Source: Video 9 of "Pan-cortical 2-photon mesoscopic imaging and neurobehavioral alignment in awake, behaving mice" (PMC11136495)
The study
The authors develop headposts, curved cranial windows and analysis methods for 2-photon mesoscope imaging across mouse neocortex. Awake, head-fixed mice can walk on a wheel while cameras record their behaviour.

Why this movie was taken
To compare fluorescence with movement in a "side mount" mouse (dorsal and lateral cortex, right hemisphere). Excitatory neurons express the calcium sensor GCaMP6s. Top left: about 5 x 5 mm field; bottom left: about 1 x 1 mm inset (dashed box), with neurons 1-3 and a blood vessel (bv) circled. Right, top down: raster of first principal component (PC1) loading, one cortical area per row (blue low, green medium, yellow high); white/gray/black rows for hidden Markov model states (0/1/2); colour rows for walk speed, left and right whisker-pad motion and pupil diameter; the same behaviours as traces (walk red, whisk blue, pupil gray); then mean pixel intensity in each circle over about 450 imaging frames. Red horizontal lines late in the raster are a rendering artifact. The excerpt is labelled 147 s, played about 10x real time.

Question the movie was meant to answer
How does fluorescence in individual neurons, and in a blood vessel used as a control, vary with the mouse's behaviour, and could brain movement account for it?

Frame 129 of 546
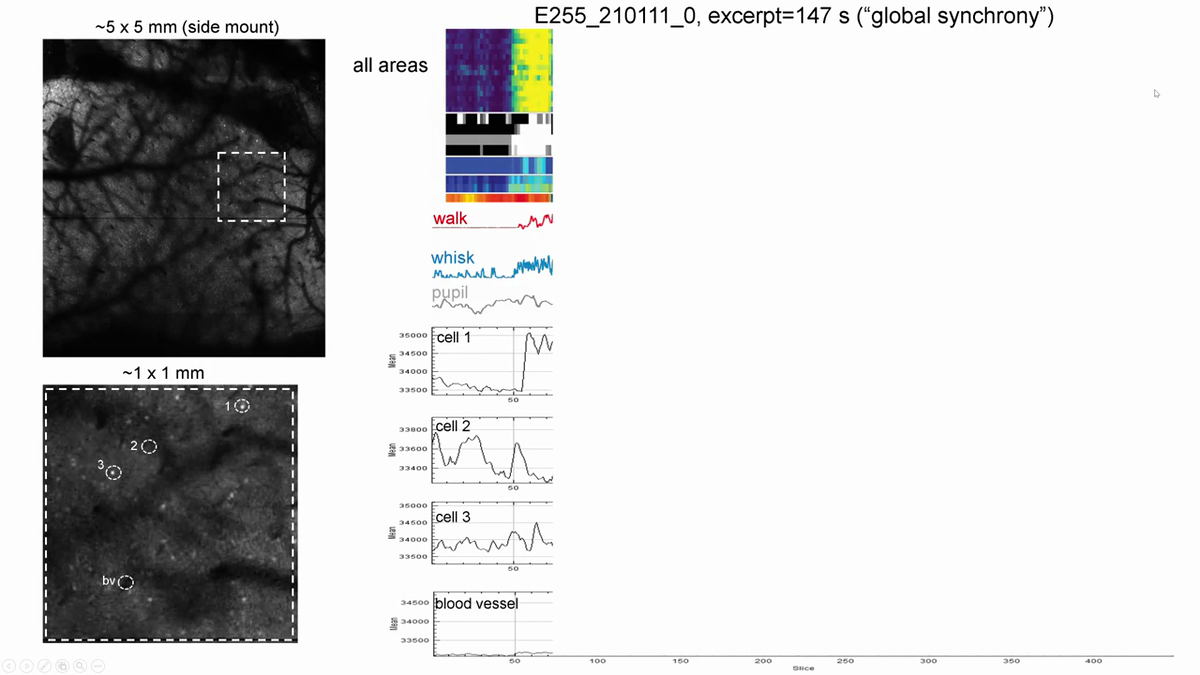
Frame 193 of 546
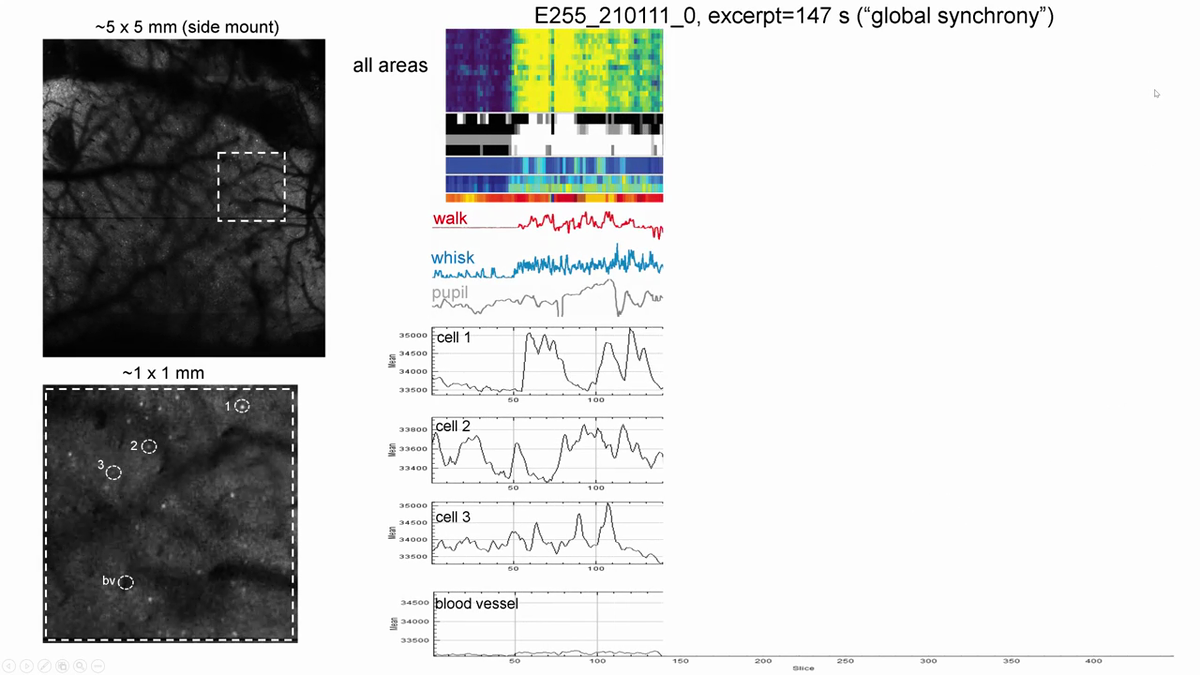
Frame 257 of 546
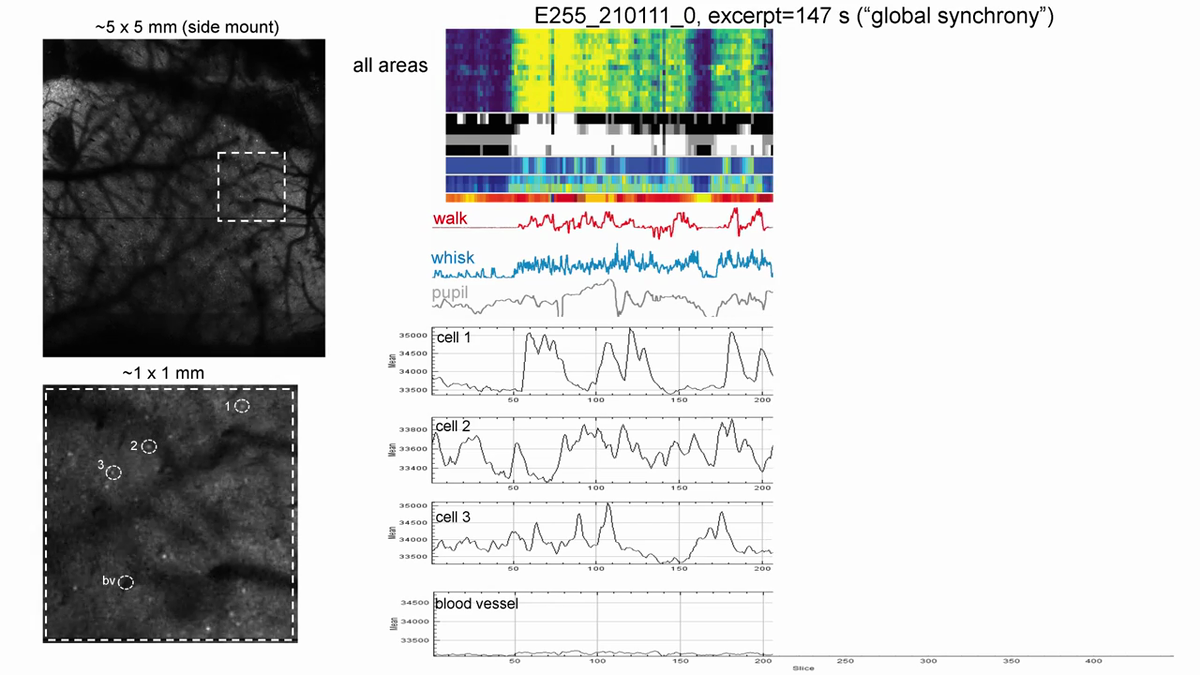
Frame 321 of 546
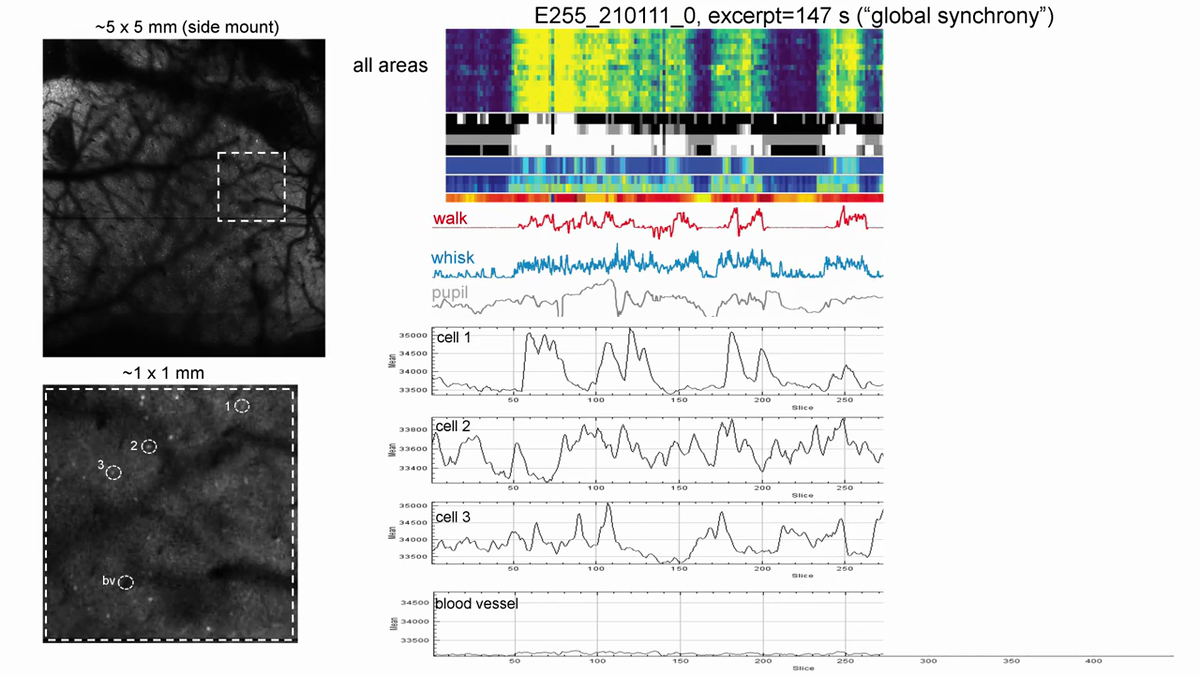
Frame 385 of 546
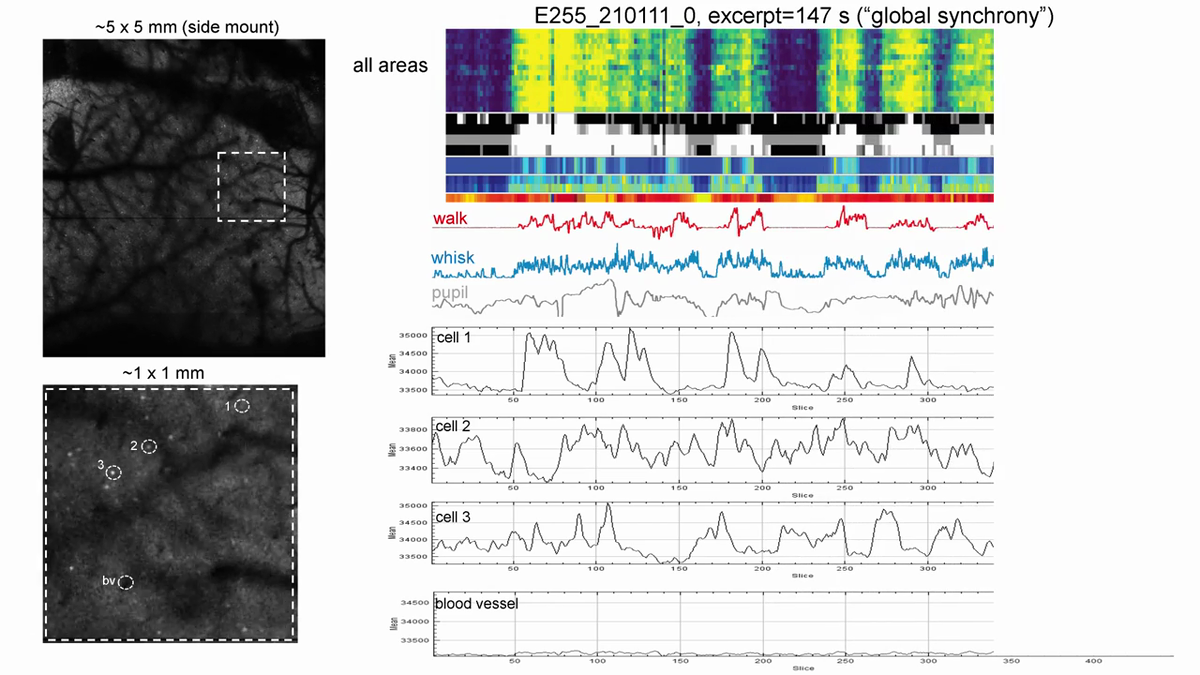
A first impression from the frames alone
The PC1 raster and its colour rows seem to run about 1-2 s ahead of the line traces, which could change the cortex-versus-whisking-versus-walking order. Seen in frames: the raster starts to the right of the trace axes and stops short of their end. In the close-ups, the bright patches of the walk and whisk colour rows sit slightly earlier than the matching humps in the walk and whisk traces, by roughly 5-6 imaging frames by eye, in several bouts. Both show the same behaviour, so they should line up. Inference: my earlier notes timed PC1 loading against the line traces and found it rising about half a second after whisking and about a second before walking. Timed against the colour rows on its own axis, PC1 rises later relative to whisking and closer to walk onset. The claim that the shared signal precedes locomotion may therefore partly reflect figure layout. This corrects my own summary.

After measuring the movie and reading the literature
Brain-activity strip is drawn 1.5 seconds early
In this video the colour strip of brain-wide activity sits about 1.5 seconds too far left of the behaviour and cell traces beneath it, so in most movement bouts the cortex seems to become active before whisking when, on its own clock, it becomes active just after.

What could not be tested comes first. The original timestamps were out of reach, so why the raster is displaced is inference, and everything below concerns one excerpt from one mouse.

Video 9 draws walking, whisking and pupil twice: as colour rows attached to the PC1 raster, and as line traces below. They should coincide. Matching them gives a scale of 1.000 and a shift of 7.5-8 px. Walk and whisk each give 1.39-1.59 s in 9 of 9 windows, with no trend; pupil agrees more weakly, and imposed shifts are recovered to a pixel. In shorter windows one whisk fit of ten failed. The raster is thus about 4.6 imaging frames, 1.5 s, early. The first reader saw this correctly.

Does PC1 move with its rows? The movie supplies an independent neural signal. Fluorescence in circles 1-3 matches the plotted cell traces (r 0.92-0.98), placing whole-field fluorescence on the trace axis. It trails PC1 in 9 of 9 windows, and two field-wide dark dips are early in the raster by 1.1 and 1.3 s. These support a block displacement. They are less exact than the behaviour rows: the fluorescence lag drifts from 1.0 to 2.4 s, and the dips fall 0.2-0.4 s short. I have no tested explanation for the drift.

The consequence for biology is partial. Read straight down the figure, PC1 half-rise precedes whisking in 4 of 6 bouts; corrected, it follows whisking in 6 of 6, by a median 0.6 s. This is the larger change, and the first reader's stated lag after whisking against the traces did not reproduce. For walking, the lead over the first wheel movement shrinks from a median 1.7 to 0.2 s at half-rise, split three bouts to three. Yet at 20% rise PC1 still leads in 6 of 6, and half-maximal walking is preceded in 6 of 6 by 1.1-3.1 s. Layout inflates the lead without creating it. The sixth bout lies beside the red-line artefact.

The passages read make no lag claim and mention no offset; the six figures opened are too compressed to show it. Videos 8 and 10 show PC1 after whisking, but have no duplicate rows to test. Whisking 0.5-5 s before walking is already reported (PMC10238096), so the corrected order is expected. The movie's stated conclusion, that neurons differ and the vessel is nearly flat, does not rest on raster timing. This merits a correction note; it is not a discovery.

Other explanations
1. Stretch or different sampling: excluded, best stretch 1.000. <2%.
2. Binning or smoothing of colour rows: columns are about 0.56 s, so a fraction of that at most (inference). About 3% as main cause; could account for some of the 0.2-0.4 s scatter in the dips.
3. Wrong start time for the exported block rather than mis-pasting: same appearance, same correction; not separable, perhaps 15% (inference).
4. Behaviour traces, not raster, misplaced: then fluorescence should match PC1 on the trace axis. It trails PC1 in 9 of 9 windows and both dips are early. About 4%.
5. Only the behaviour rows misplaced within the raster, with PC1 correct: speaks against it, the dips and fluorescence. About 4%.
6. Real cortical lead over whisking as explanation of the row shift: excluded, since rows and traces show the same behaviour.

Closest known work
PMC11136495 (source; opened, passages): same video; offset not mentioned.
PMC10238096 (opened, passages): nearest for the biology. Whisker-pad movement starts 0.5-5 s before walking; cholinergic and noradrenergic axons rise with whisking and VIP cells lag it by under 150 ms. Same order as the corrected movie; different cell types, many more bouts.
PMC10120783 (opened, passages): widespread cortical ramp-up in the 3 s before spontaneous locomotion by widefield imaging.
What is left as new: only the measured layout offset in this one video. No searched abstract discusses it.

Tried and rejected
Stretch: none. Absolute walk speed: same shift. Walk-row onsets by hue: unreliable, the colour map hides slow walking. Fluorescence onsets per bout: too scattered to use (against whisking -0.29 to +3.48 s; against half-maximal walking -2.24 to +1.80 s). Fluorescence of the inset alone trails PC1 by 1.19 s with r only 0.60. The first reader's PC1 lag of half a second after whisking, timed against the line traces, did not reproduce: raw PC1 leads the whisk trace by 1.04 s overall. Side note: the dark dips look additive (offset -4.6 and -8.3 grey levels, slope 0.95 and 1.01), suggesting a background change; cause not tested.

